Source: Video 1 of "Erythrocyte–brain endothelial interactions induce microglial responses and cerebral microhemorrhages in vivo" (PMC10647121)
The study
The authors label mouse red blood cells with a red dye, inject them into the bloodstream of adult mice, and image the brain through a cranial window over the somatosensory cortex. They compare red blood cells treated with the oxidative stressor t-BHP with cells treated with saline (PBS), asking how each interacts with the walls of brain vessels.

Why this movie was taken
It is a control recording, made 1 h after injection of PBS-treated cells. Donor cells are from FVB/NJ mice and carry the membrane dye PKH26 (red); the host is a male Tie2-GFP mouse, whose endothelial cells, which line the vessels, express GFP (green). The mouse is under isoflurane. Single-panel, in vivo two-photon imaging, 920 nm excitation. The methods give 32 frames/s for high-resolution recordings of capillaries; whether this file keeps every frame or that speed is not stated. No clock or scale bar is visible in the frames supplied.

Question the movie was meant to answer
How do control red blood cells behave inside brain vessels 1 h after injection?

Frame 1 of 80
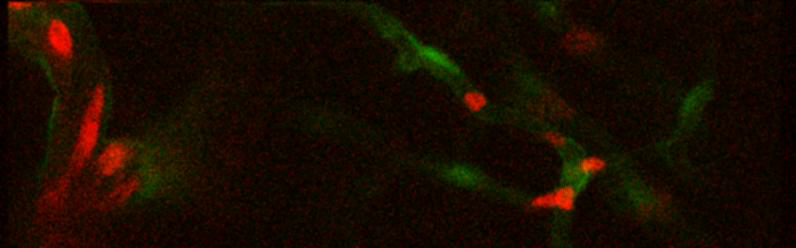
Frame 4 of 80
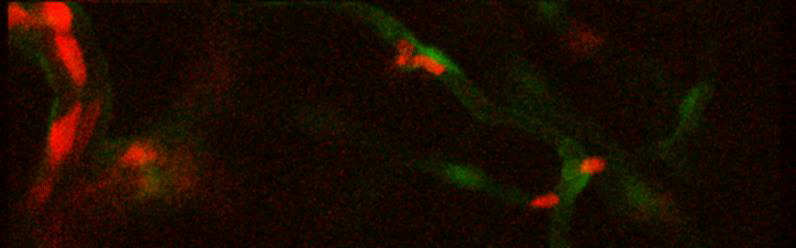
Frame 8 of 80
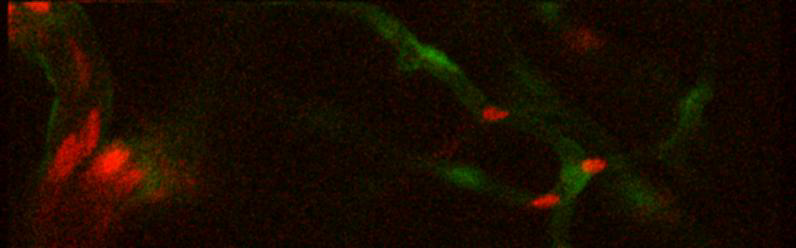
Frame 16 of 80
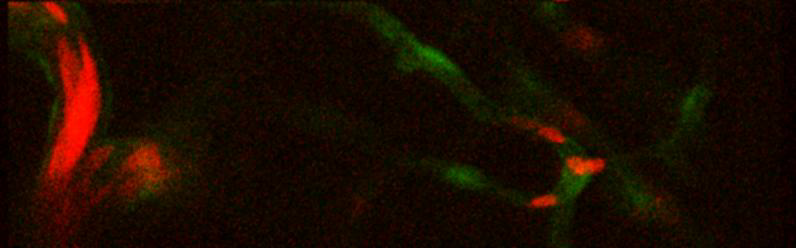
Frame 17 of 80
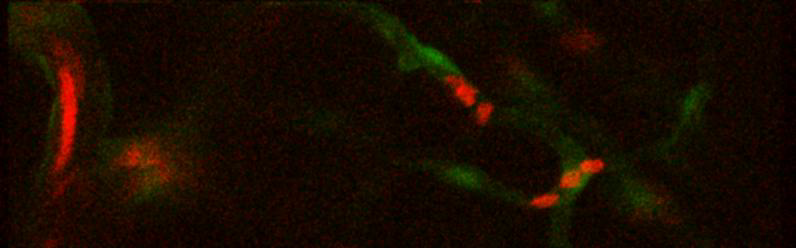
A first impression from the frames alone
One red cell may gate a capillary branch, with abrupt release and immediate reopening. Seen: one donor cell sits at this branch mouth through frame 60, while other cells pass it and no labelled cell is seen entering. At frame 61 a cell, probably the same one, lies about 2.5 cell lengths inside. More labelled cells enter from frame 66 to 80. Inference: a single healthy, untreated red cell can hold a branch shut and switch the junction from one open exit to two. A rise in driving pressure that freed the cell and also drove the later cells would look the same. Unlabelled host cells could have moved ahead of or behind the holder unseen.

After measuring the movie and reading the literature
Stuck red cell frees after a flow rise
In a healthy-control recording, one red blood cell sat at the mouth of a tiny brain vessel, then shot in between two frames and a few others followed, but blood nearby had already sped up before that, so the cell was probably not a self-acting gate.

The first reader's event is real, and it is one event. A labelled control red cell sits at the mouth of a capillary side branch for 60 frames without measurable creep. Between frames 60 and 61 it leaves, and a cell of similar size appears 61 px inside the branch. None of about 24 labelled cells passing the junction entered the branch before; three of about seven did afterwards (hand-read). There is no splice.

What the claim of a gate needs and cannot get comes first. Plasma and host cells are unlabelled, so an unseen cell further along could have been the real plug. There is no second release: 0 of 5 other movies show one.

The reader's own refuter, a flow rise before release, is present. Feed cells move 85 px per frame before frame 36, 125 px in frames 36-57 and 83 px after release; link-free correlation agrees. Allowing for choosing the window after looking, p is 0.017. A deeper vessel shows the same pattern, on few cells, at p=0.056, and the large vessel could not be measured. Two other stationary cells move in the same period: one at the lower-left branch mouth from frames 36-38, and a deep one from about frame 50. The lower cell stops again inside its branch and no labelled cell follows it, so leaving a mouth does not by itself open a branch.

Several results pull the other way. Release came late in the rise, not at its start. Speeds just after it are still fairly high. At 24 h the same field, without held cells, keeps a steady speed of 42-52 px per frame, against 32-73 px in the comparable limb here. Large swings are therefore not routine in this field, and the lower cell's move may itself have changed the flow. Cells also keep entering the opened branch once feed speed is back at or below its first level, which favours a local plug over raised flow alone.

I favour an ordinary transient stall freed during raised flow, at about 50%; a local chain, an unseen plug and a self-contained gate remain open. Cause is untested.

The source paper's caption says control cells can stall temporarily. Brief capillary stalls are published, as are healthy cells lingering at branch points. What is left as new is one labelled example with flow measured around it.

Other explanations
(a) Self-contained gate: this cell alone shut the branch and its chance release opened it. For: 0 of ~24 entries before, 3 of ~7 after; still open after flow fell. Against: flow rise precedes release; 1 event. About 0.15.
(b) Unlabelled blocker further along, with the labelled cell only last in the queue. For: the lower cell left its mouth and stopped again inside, with 0 labelled entries behind it by frame 80. Against: nothing direct; untestable here. About 0.15.
(c) Local chain: the lower cell leaving at frame 36-38 unblocked the stem, raised flow and helped dislodge the upper cell. For: same onset within sparse sampling; no such flow shift at 24 h without held cells. Against: the deep vessel also sped up (6 links against 12), unless it is connected; the later fall in flow needs another cause. About 0.18.
(d) Artefact (splice, focus, overlap): about 0.02.

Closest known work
Nearest opened: PMC10495839 (passages), brief spontaneous brain capillary stalls, mostly under 8 s. Same: transient stall. Differs: unlabelled shadows over many capillaries. Left as new: one labelled healthy cell seen leaving a branch mouth, with later entries and feed speed measured (n=1).
PMC12340613 (opened, passages): stalls in healthy mice with recovery when flow resumes, and flow redistribution discussed. Differs: point oxygen and flux measurements.
PMC13351919 (opened, passages): healthy red cells linger at bifurcations in vivo and alter partitioning. Differs: slowing in transit, no fixed plug.
PMC11480766 (not opened, search result only): microfluidic lingering.
PMC9204343 (not opened, search result only): activity-dependent recanalisation of microsphere-plugged brain capillaries.
PMC6501506 (not available): likely close on stall dynamics.

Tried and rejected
Creep of the upper holder before release: none beyond drift. Branch entries before frame 61: four faint peaks are a crossing vessel. Large left vessel speed: lags -42, +64, -16 px, aliased. Deep vessel read in reverse: no stable peak. Short-block correlation (frames 36-48, 61-71): too few cells, hit search limits or wide intervals. Window 31-50 in the feed still reads 88, so onset near 36 rests on individual links; the window scan for the feed picks links from frame 43 on. Spontaneous speed swings as routine: not supported by Video 2. Diversion into the opened branch as cause of the later slowing: not separable. Real time: not stated; at 32 frames/s with none dropped, 60 frames is about 1.9 s (inference).

